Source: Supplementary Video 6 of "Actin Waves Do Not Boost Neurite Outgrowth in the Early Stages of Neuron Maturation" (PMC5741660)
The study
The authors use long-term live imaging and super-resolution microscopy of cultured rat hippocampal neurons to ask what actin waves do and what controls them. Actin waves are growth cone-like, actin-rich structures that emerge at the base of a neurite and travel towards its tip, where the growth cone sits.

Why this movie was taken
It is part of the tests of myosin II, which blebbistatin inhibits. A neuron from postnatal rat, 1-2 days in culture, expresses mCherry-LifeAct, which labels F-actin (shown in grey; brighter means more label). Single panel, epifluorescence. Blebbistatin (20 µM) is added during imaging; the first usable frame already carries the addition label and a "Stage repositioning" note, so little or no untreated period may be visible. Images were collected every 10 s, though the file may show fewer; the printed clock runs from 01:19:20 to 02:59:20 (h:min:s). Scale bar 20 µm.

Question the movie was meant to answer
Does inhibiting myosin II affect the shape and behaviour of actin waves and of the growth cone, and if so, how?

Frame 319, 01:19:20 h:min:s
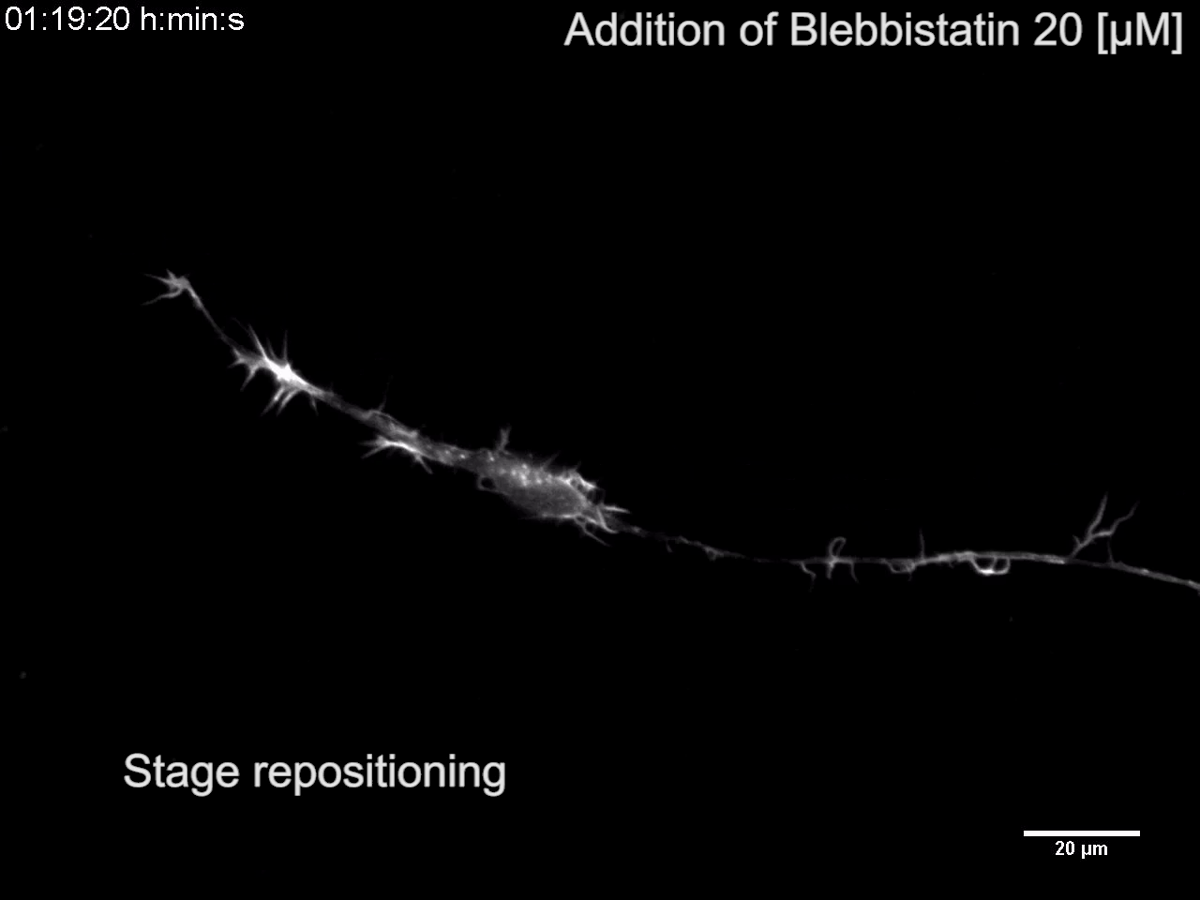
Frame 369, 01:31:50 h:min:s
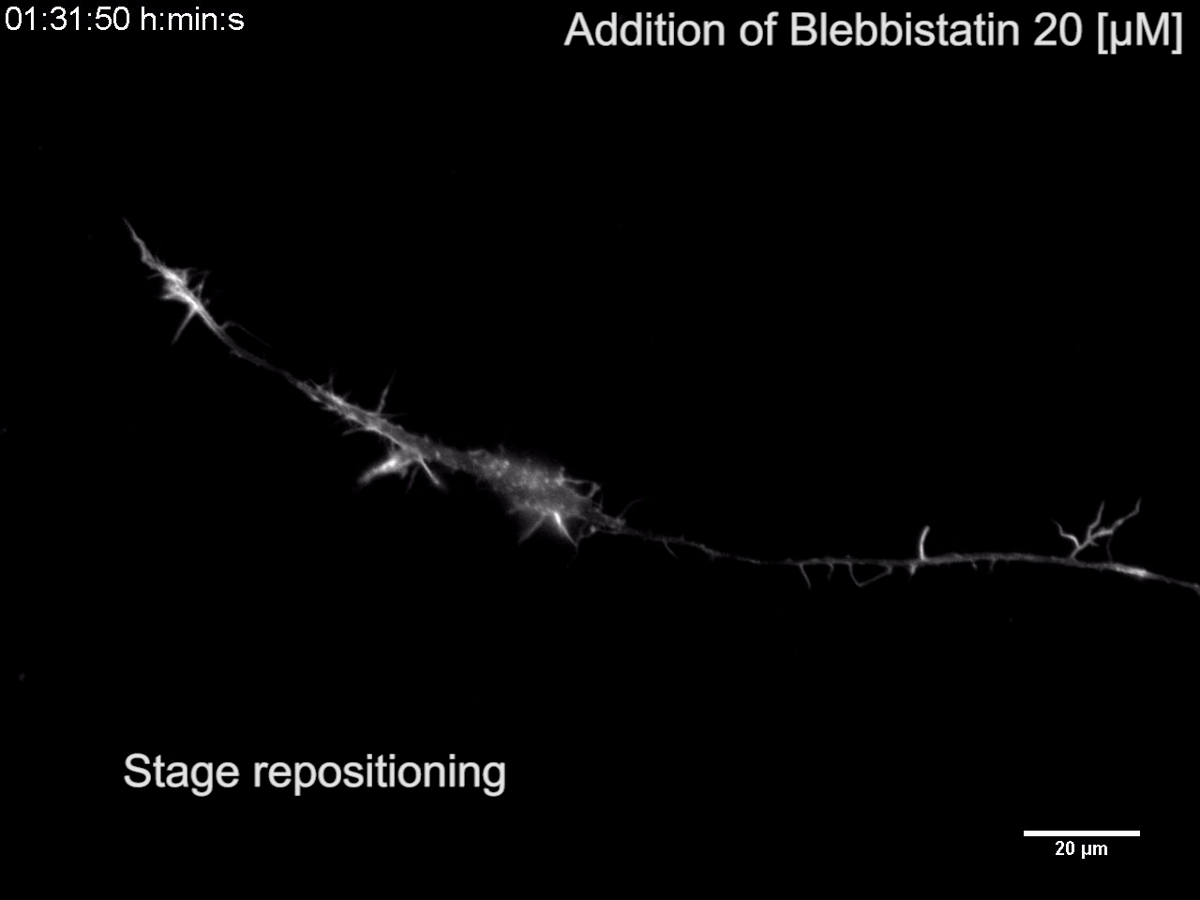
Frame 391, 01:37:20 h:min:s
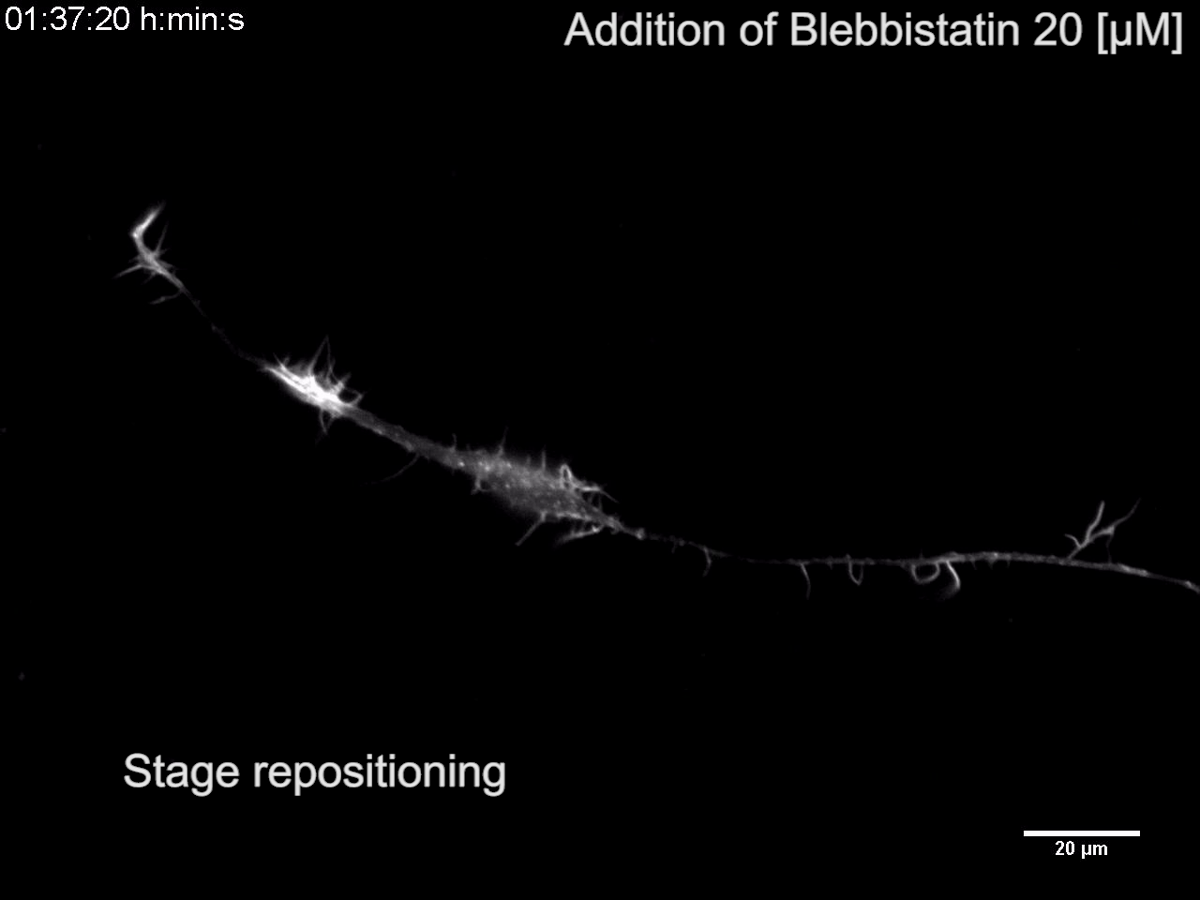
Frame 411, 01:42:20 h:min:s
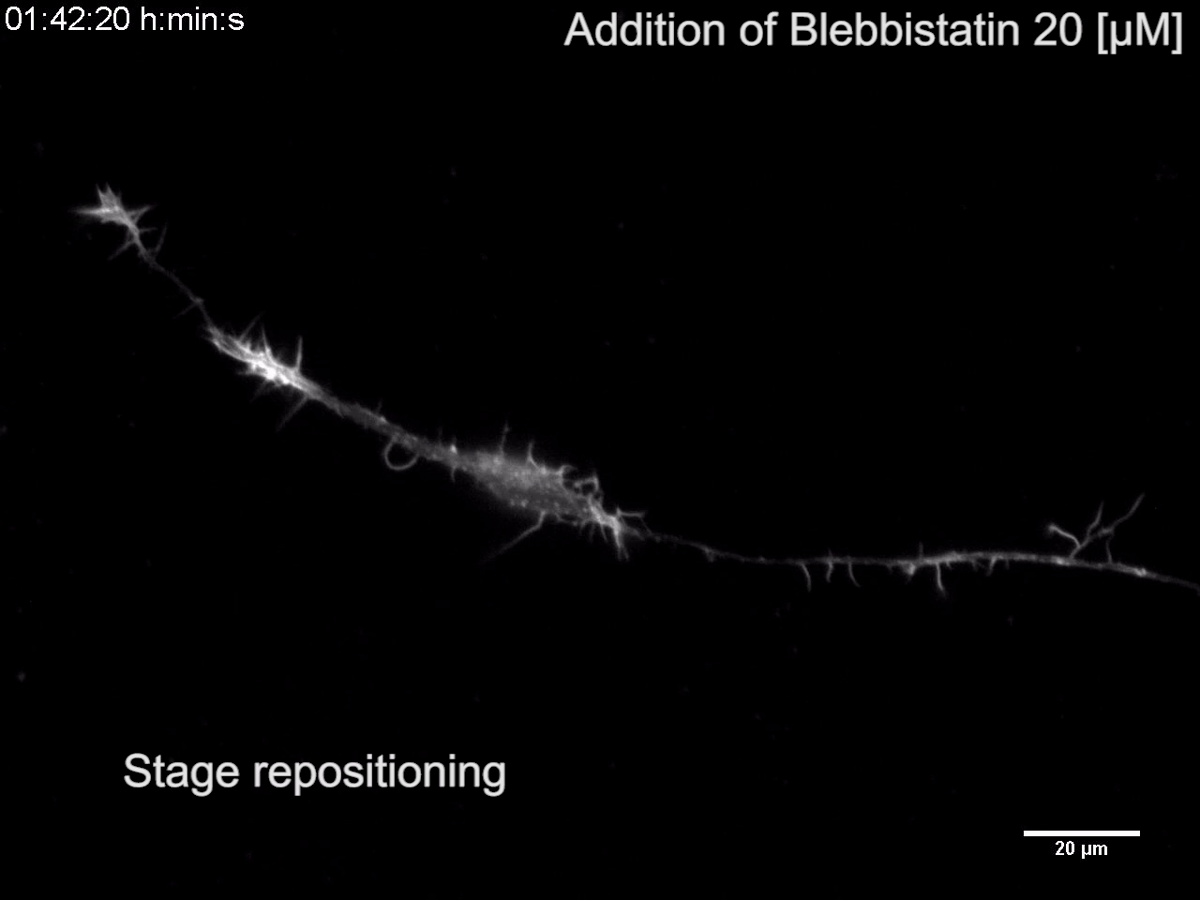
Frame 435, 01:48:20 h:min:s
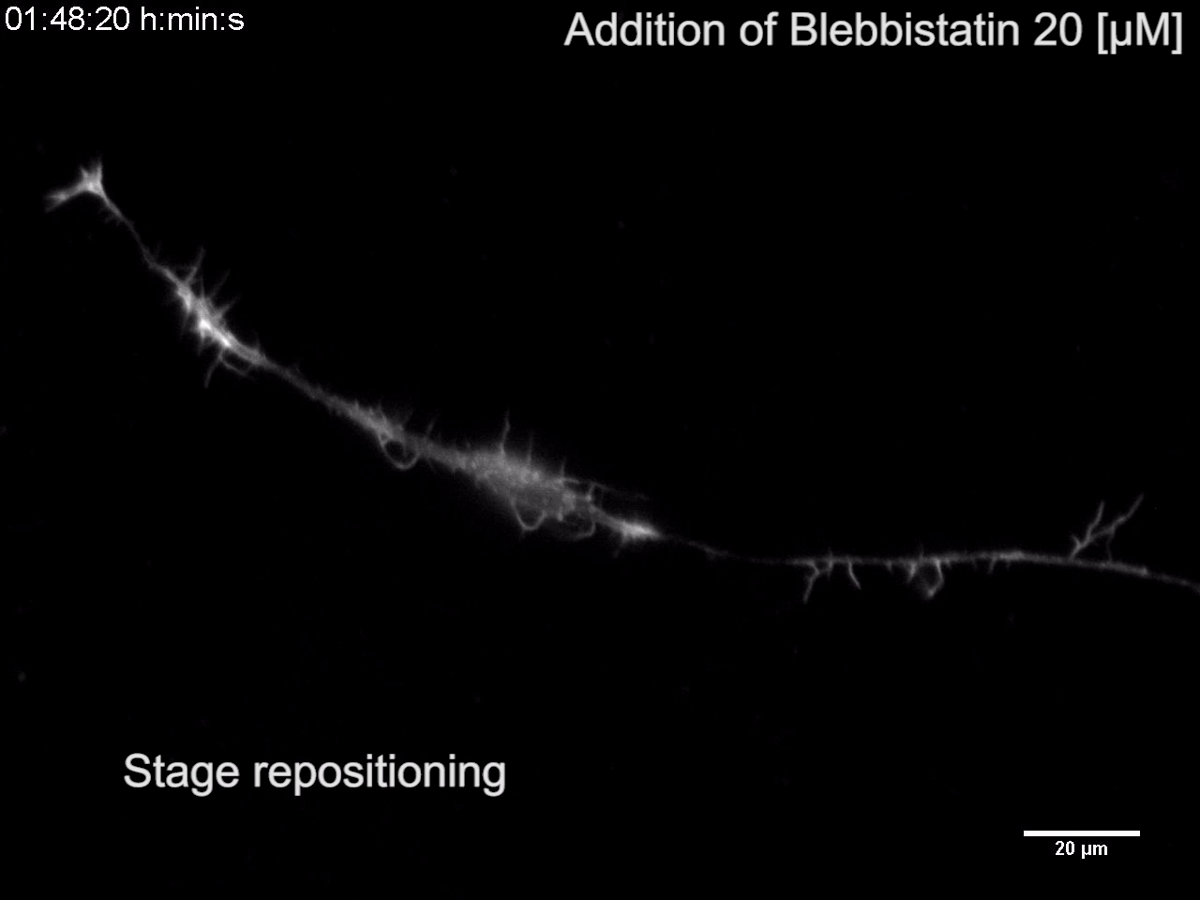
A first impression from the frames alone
One spot on the proximal shaft repeatedly produces fans, loops and wave starts. Seen: a filopodial fan at frame 319, a loop at 330, the fan that becomes wave 2 at 353-369, a loop that opens and re-forms at 410-435, small clusters at 479 and 513, the early wave 4 cluster at 524, and curled protrusions and a cluster at 551-570 all arise within a few micrometres of each other, largely on the same side. Between waves the site is rarely quiet. Inference: the neuron may keep a long-lived local nucleation site, such as a patch of Rac or Arp2/3 activators or a stable adhesion, and the loops may be weak or failed firings of it rather than unrelated curling. Known: local Rac1 activation at a neurite base can start waves (PMC4805541, cited in the notes), so a persistent activator patch is plausible.

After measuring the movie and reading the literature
A fixed side-spot keeps sprouting where waves begin
In one young nerve cell, one spot on the side of a neurite kept sprouting actin-rich protrusions for over two hours, before and after a myosin II blocker, in the zone where actin waves begin; whether the spot launches the waves is not settled.

The first reader proposed that one point on the short neurite repeatedly makes fans, loops and wave starts. The point is real. Whether it makes the waves cannot be decided from one label in one neurite.

The file also holds about 70 untreated minutes. After registering the cell and straightening the neurite, the lower side shows a stationary band 23-24 µm from the soma centre. It exceeds randomised positions in frames 319-571 and, independently, in the untreated frames (0 of 200 randomisations each); frames 319-449 alone do not reach significance. It stays within about 1-2 µm until frame 600, then weakens. Some protrusion is there in 95-97% of frames from 81 to 599 outside the gap at drug addition, which was not scored. It changes between fan, loop, curl and single filopodium, so it is not debris. It is mostly one-sided: lower exceeds upper in 96% of frames 319-571, but only 75% untreated, when the opposite side also peaks at the same distance. Weaker fixed sites exist elsewhere.

Waves are the weaker half. Of nine followed, three first brighten within 3 µm of the site and two start nearer the soma and cross it. Of four late waves, two trace dimly back to the site at low threshold and two do not by threshold, though by eye one cluster seems to leave the site. That is 3 of 9 strictly, 5 of 9 leniently. This overturned my own earlier view that the drug separated the site from wave birth. After frame 381 site activity does not predict distal signal, while some neighbouring positions do. Nothing shows that loops are failed firings.

Other movies are mixed. Video 3, untreated, has a one-sided fan at a neurite base in about 9 of 12 viewed frames while waves run past. Video 2 has one lone lasting filopodium. Video 1 has many waves and no comparable site, so waves do not need one.

The best reading, inferred, is an anchored filopodium base or nascent branch within the wave-birth zone, which survives blebbistatin. A wave-firing patch remains a live rival at 0.3. The source paper plots wave positions for this movie in Fig 7D and frequency and velocity in Supplementary Fig 8, with no fixed site in the passages read. The nearest opened work is somatic actin patches as wave origin, with Rac1-triggered waves and proximal width setting wave rate. What is left as new is modest: one long-lived lateral site, described once. Rac1 or Arp2/3 and adhesion markers, and a count over many neurites, are the missing tests.

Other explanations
1. Standing Rac/Arp2/3 patch that fires waves (reader's view): 0.3. For: the 3-5 of 9 starts above; before the drug site activity leads signal at 33-43 µm by 4.5-9.5 min (r 0.42-0.46, p 0.00-0.01). Against: windows at 20 and 27 µm give equal or higher r, as any passing wave would; 13 bursts at the site against 9 waves; no post-drug coupling at the site; no evidence that loops are failed firings.
2. Site left behind or maintained by passing waves: 0.13. For: stationary streak clearest after the frame-75 wave, and a 33 µm upper streak appears after the same wave. Against: 72% occupied in frames 1-80, active between waves.
3. Blebbistatin-induced curling: 0.03 for the site itself, present in about 70 untreated min; whether loops become commoner was not measured.
4. Drift, debris, focus or display artefact: 0.02. Registered, shape changes, no duplicated frames.

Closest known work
Nearest: PMC13538037 (opened, passages): somatic actin patches are the origin of actin waves in cortical neurons. Same: a local actin source precedes waves. Differs: in the soma, not a fixed lateral point on the shaft. 
PMC4805541 (opened, passages): Rac1 activation at a neurite base suffices to start waves; shows sufficiency, no endogenous fixed patch in the passages read. 
PMC5372798 (opened, passages): waves emerge near the soma and their rate follows proximal width; supports a birth zone. 
PMC4381785 (opened, passages): actin patches precede dendritic filopodia, promoted by Rac and limited by ArhGAP44. 
PMC6168249 (opened, passages): actin blobs stall at future dendrite branch points in fly. 
PMC5741660 (source, opened, passages): wave positions of this movie, not protrusion sites. 
PMC4559444 (search result only): filopodia as branch precursors. 
Left as new: only the description of one hours-long, myosin-inhibitor-resistant lateral site in the wave-birth zone.

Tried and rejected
My earlier claim that blebbistatin separates the hotspot from wave birth (late waves starting 12 µm further out) is withdrawn: at lower thresholds 2 of 4 late waves trace back to 21-27 µm, so they may only brighten further out, and two untreated bands also brighten at 34-42 µm. Back-extrapolating three late waves gives crossings at 404, 488, 536, 11-17 frame numbers (about 3-4 min) from the nearest bursts 421, 477, 523; inconclusive. Soma-centroid tracking failed. Joint analysis of other movies gave no output, redone in checks. Video 3 streaks at 18 and 32 µm rejected as debris. Post-drug upper peaks not above null.

